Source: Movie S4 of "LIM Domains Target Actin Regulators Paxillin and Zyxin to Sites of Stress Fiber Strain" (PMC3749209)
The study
The authors film living mouse fibroblasts to study how actin stress fibres, contractile bundles of actin filaments, cope with mechanical strain. They look at spontaneous, local strain events on these fibres and at two LIM-domain adaptor proteins, zyxin and paxillin.

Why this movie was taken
It is one of the tests in cells lacking one of the two proteins. The cells are fibroblasts from paxillin-null mice, grown on fibronectin-coated glass and left unperturbed. They express zyxin-GFP (reports where zyxin is) and Lifeact-mApple (labels filamentous actin). The movie is a small crop with two greyscale strips, labelled Zyxin (top) and Actin (bottom); they appear to show the same region in the two channels. Spinning disk confocal, 60x lens, one frame every 10 s; 51 frames, with a printed clock running from 00:00 to 08:20 (min:s). No scale bar is visible in the frames shown.

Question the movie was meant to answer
In cells without paxillin, how do the zyxin and actin signals along a stress fibre change over time, if at all, and where?

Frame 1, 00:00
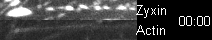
A stress fibre in this paxillin-null fibroblast is a contractile cable: actin filaments crosslinked by α-actinin, pulled by myosin II, and anchored through integrin adhesions to the fibronectin below. Zyxin sits at those adhesions and, in other fibroblasts, at the α-actinin-rich dense bodies spaced along the fibre. The fibre holds the tension its own myosin generates, so a weak stretch can suddenly give way and elongate. In other work, zyxin moves to such strained sites within seconds to minutes and brings in α-actinin and VASP, which help restore actin there. The experiment asks whether zyxin can still respond this way without paxillin, a fellow LIM protein and adhesion adaptor.

At the start the fibre looks intact. Zyxin is concentrated in a large elongated plaque, probably the focal adhesion anchoring one end, and in a row of separate puncta along the fibre, as expected for dense bodies. So neither kind of zyxin localization strictly requires paxillin. F-actin forms a thin, faint but continuous bundle leading away from the adhesion region, with no obvious gap. The stretch between the plaque and the first strong puncta carries little zyxin, so any new recruitment there should stand out. The plaque is saturated, which would hide modest changes within it.

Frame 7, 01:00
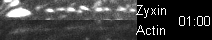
One segment of the fibre is already beginning to weaken, although the cable as a whole still holds its load. The first and third dense bodies from the plaque, with a weak one between them, move apart by a little under a tenth, almost all of it after 00:30, while dense bodies farther out barely move. Between the two, F-actin falls by about a third at 00:30 to 00:50 while the fibre just beyond keeps its signal. Single frames are noisy, but this is local and so not bleaching. Crosslinker slip or filament breakage could cause such thinning; the movie does not report which.

Zyxin in the weak second dense body, right inside the thinning stretch, becomes more distinct by 01:00. The gain is modest and could be the first recruitment or ordinary fluctuation. The rest of the row keeps its order and nearly its spacing, and its slight sideways shift together with the plaque fits drift of the cell or stage. Without paxillin, then, zyxin is stably placed on the fibre, and a strain event is probably starting in the segment around the second dense body.

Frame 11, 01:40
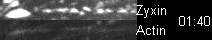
The weakened segment is now lengthening fast. The dense body nearest the plaque creeps toward the plaque while the second and third move away, so the distance from first to third grows by roughly a quarter over 40 s, several times faster than in the first minute. Drift cannot move neighbours in opposite directions. The separation is still gradual, suggesting crosslinker slip or progressive filament breakage rather than a snap. Beyond the third dense body, the spacing to the next strong group shrinks slightly, as expected if myosin in sounder segments shortens while the weak one gives.

F-actin is thinning in exactly this stretch: around the second dense body it falls to about a quarter of its opening level, while the fibre just beyond the third stays much brighter, so bleaching or focus cannot explain the loss. Zyxin in the second dense body brightens and spreads along the fibre axis by 01:40. Stretching alone would dim it, so recruitment has probably begun, alongside the actin loss rather than long after it.

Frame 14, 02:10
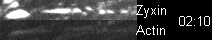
Zyxin is now being recruited to the yielding segment, so paxillin is not required for this response. Zyxin first swells around the second dense body (01:50), then fills the gap to the first (02:00), and by 02:10 forms a continuous band reaching almost to the third. Stretching existing zyxin would have dimmed it; instead the zone becomes longer, thicker and brighter. Dense bodies farther along do not brighten, and none visibly empties, pointing to local capture, probably from the cytosol. In other work, zyxin's LIM domains bind tensed actin filaments and bridge broken ones (PMC11118565), a likely basis here.

The segment is still lengthening: the third and farther dense bodies shift away from the plaque, while the band's near end creeps toward it. F-actin is now almost gone from the middle of the segment but still plain on both sides, so zyxin fills a real gap in the bundle and is brightest where actin is weakest. Some filaments too faint for Lifeact to show must probably remain, since the two sides do not fly apart. Saturation hides the band's full zyxin gain.

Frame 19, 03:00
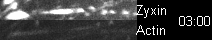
The segment is still yielding, though somewhat more slowly, while the fast phase of zyxin recruitment is over. From the band's near end to the third dense body the segment lengthens by a further eighth or so in 50 s. Nearly all of this comes from the third dense body moving away from the plaque, because the near end has almost stopped. Dense bodies farther out move less, so sounder fibre is shortening, probably through myosin, and drawing on the weak part. The band gains much less length and area than in its growth before 02:20; most available sites may be filled, though saturation could hide further gain.

Zyxin is retained through most of the band. Its plaque-side tip looks fainter at 03:00, but one frame cannot establish release. F-actin still has a clear gap alongside the zyxin, and the gap's far edge moves off with the third dense body. Its plaque-side edge has begun to fill with weak signal. That could be early regrowth or filaments pulled in from the adhesion side, and the core remains nearly bare.

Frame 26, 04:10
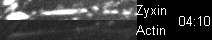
The strained segment is still yielding, and zyxin remains bound along it and continues to accumulate as it lengthens. The third dense body and those beyond it keep moving away from the plaque, the farthest ones least, so the sounder fibre is still shortening, probably through myosin, at the weak segment's expense. The plaque-side end of the band stays nearly fixed while its far end follows the third dense body, lengthening the band by about a tenth in 70 s.

The band keeps its thickness as it lengthens, so its bright area grows; further binding, rather than stretching of a fixed amount, best explains that, although saturation prevents judging the total. The tapered plaque-side tip fills in by 03:40 and stays bright, so its faintness at 03:00 was not the start of release. Zyxin is thus retained without paxillin for at least two minutes after recruitment.

F-actin is slowly refilling the gap. Weak signal now extends from the plaque side well into the formerly bare core, roughly doubling there while the actin signal at the adhesion fades. The stretch next to the third dense body is still the thinnest. New polymerization or existing filaments sliding in would both fit.

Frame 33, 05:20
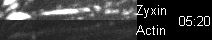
The segment is still yielding under the fibre's tension, only a little more slowly than before, and zyxin stays bound along it more than three minutes after recruitment. The third dense body moves steadily away from the plaque, lengthening the segment by about 7% in 70 s, while the most distant group hardly moves. The fibre between them therefore keeps shortening, probably through myosin, and the load on the weak segment has not vanished.

The zyxin band no longer keeps pace with this movement. Its far end drew back slightly by 04:30, then advanced again, for little net growth, leaving a wider gap to the third dense body that holds only weak zyxin. The band keeps its thickness, so bound zyxin is neither growing fast nor leaving; recruitment has probably reached a plateau, though saturation prevents a firm choice. The more distant dense bodies dim, so bleaching, focus or zyxin loss may act there.

F-actin stays partly restored. When frames are averaged, weak signal persists across most of the former gap and has not fallen back, although the Lifeact signal elsewhere is fading. It is still clearly dimmer than the fibre beyond the third dense body, so repair is incomplete.

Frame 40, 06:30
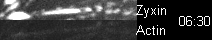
The strained segment has nearly stopped lengthening, gaining only about 3% in 70 s, while zyxin remains bound along it more than four minutes after recruitment. The third dense body still edges away from the plaque, but the band's plaque-side end now begins to move the same way instead of staying put. The segment is thus starting to transmit pull rather than give way, a sign that it has stiffened or that neighbouring fibres share the load. The fibre beyond keeps shortening slightly, so myosin is probably still pulling.

The band lengthens by about a twentieth and keeps its outline without a clear break, so zyxin has not been released wholesale. Slow exchange with some further binding could explain this, but saturation hides the total. Dense bodies beyond the fourth become dimmer, perhaps through zyxin loss, bleaching or a focus change.

F-actin across the former gap is evening out: its middle gains signal while the fibre just beyond the third dense body fades. Material may be added in the gap or drawn in from beyond, and bleaching lowers the rest. One thin spot nearer the plaque remains. The timing fits partial actin repair helping the segment to resist, but does not prove it.

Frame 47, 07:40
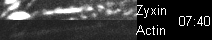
The strained segment no longer lengthens. It now moves as one piece: the band's plaque-side end and the third dense body edge away from the plaque at the same slow rate, so the spacing between them holds steady. The most distant dense bodies hardly move, so the fibre between is probably still shortening through myosin, but the stretch between plaque and band now yields instead. The formerly weak segment therefore seems to bear its load again. Zyxin remains on it more than five minutes after recruitment, and by 07:40 the band's far end tapers into a weak bridge toward the third dense body.

By 07:40 zyxin also looks thinner and more uneven in the plaque-side part of the band. This could be the first local release, but a similar dip at 03:00 reversed, so it needs to persist. Zyxin puncta beside the far end, probably dense bodies of a neighbouring fibre, become more distinct and also shift away from the plaque, suggesting that the fibres move together and perhaps share load.

F-actin now forms a faint but continuous bundle right across the former gap, nearly as strong as the fibre just beyond it. The gap has thus largely filled. New polymerization is likely but not separable here from filaments sliding in.

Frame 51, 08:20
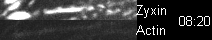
The strained segment has stopped yielding, and zyxin is still bound along it when the movie ends, more than six minutes after the band formed. The band's plaque-side end and the third dense body continue to edge away from the plaque together, so the segment keeps its length while the thin stretch beside the plaque gives slightly. Myosin pull and the segment's resistance are therefore probably balanced, with crosslinks, neighbouring fibres or restored actin bearing the load.

Zyxin refills the plaque-side part of the band by 07:50 and largely stays there, so the thinning at 07:40 was not the start of release. The weak bridge to the third dense body fluctuates but is present again at the end. Zyxin probably keeps exchanging with the cytosol while binding sites persist, though this movie cannot measure turnover.

F-actin remains a faint continuous bundle across the former gap, at roughly 60% of its opening signal although Lifeact at the adhesion has faded by more than half. Relative to the fading, actin there is largely restored. Without paxillin, then, zyxin is recruited to a strain site and retained, and the thinned actin can refill; one event cannot exclude subtler kinetic effects.

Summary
The stress fibre is a chain of contractile and crosslinked segments in series, anchored at an adhesion. When one segment weakens, myosin in sounder segments can stretch it. In this paxillin-null cell, zyxin marks the probable anchoring adhesion and a row of dense bodies. Within the first minute F-actin begins to thin around the second dense body and its neighbours start to separate; lengthening accelerates after 01:00. By 02:00 to 02:10 F-actin is almost gone from the middle of this segment but still plain on both sides. Zyxin accumulates around the second dense body (clearly by 01:50), bridges the gap to the first (02:00) and forms a continuous band by 02:10. Yielding then slows steadily and the segment stops lengthening between about 06:00 and 06:30, at about twice its original length, while the fibre beyond has shortened by more than a quarter, probably through myosin. Afterwards the segment moves away from the plaque as one piece. F-actin slowly refills the gap, first from the plaque side, and is faint but continuous across it by about 07:00. Zyxin stays on the segment for more than six minutes, with only transient local thinning.

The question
Without paxillin, zyxin moves to the lengthening, actin-poor segment between the first and third dense bodies, rather than brightening along the whole fibre. Frames 00:30 to 01:40 show actin thinning and lengthening; 01:40 to 02:10 show recruitment; 04:10, 06:30 and 08:20 show retention. Paxillin is therefore not strictly required for either. F-actin falls to less than a quarter of its opening level in the gap, then returns to roughly 60% while the Lifeact signal at the adhesion fades by more than half, so most of the local loss is made good. Averaging neighbouring frames is needed to see this, and the movie cannot separate new polymerization from filaments sliding in. In other fibroblasts damaged mechanically, knocking down paxillin likewise left zyxin's arrival and departure rates unchanged and fibres were partly repaired (PMC3711034). One event, with saturated zyxin and no matched control, cannot tell whether paxillin alters the rate or amount.

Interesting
1. The segment keeps stretching for about four minutes after zyxin arrives, then holds its length as actin refills. I am confident of both time courses; that the refilled actin is what stops the stretch is a guess, since falling myosin pull or neighbouring fibres could also do it. Tracking dense bodies while measuring traction force, and with VASP or α-actinin recruitment blocked, would test this.

2. Zyxin stays on the segment after most actin has returned, without clear decline. In the paper's movie of a strain site where paxillin is present, the zyxin patch has faded strongly by 08:20. Cells and labels differ, and saturation hides changes here, so whether paxillin loss slows release is uncertain; the knockdown data argue against it. Unsaturated zyxin imaging in null, rescued and wild-type cells, with FRAP for turnover, would decide.

3. Distant dense bodies dim through the second half of the movie, the farthest by roughly half. They may lose zyxin as their segments shorten or tension falls, but bleaching or focus change is possible, so my confidence is low. Bleach-corrected z-stacks with α-actinin and myosin markers, compared with unstrained fibres, would distinguish these.

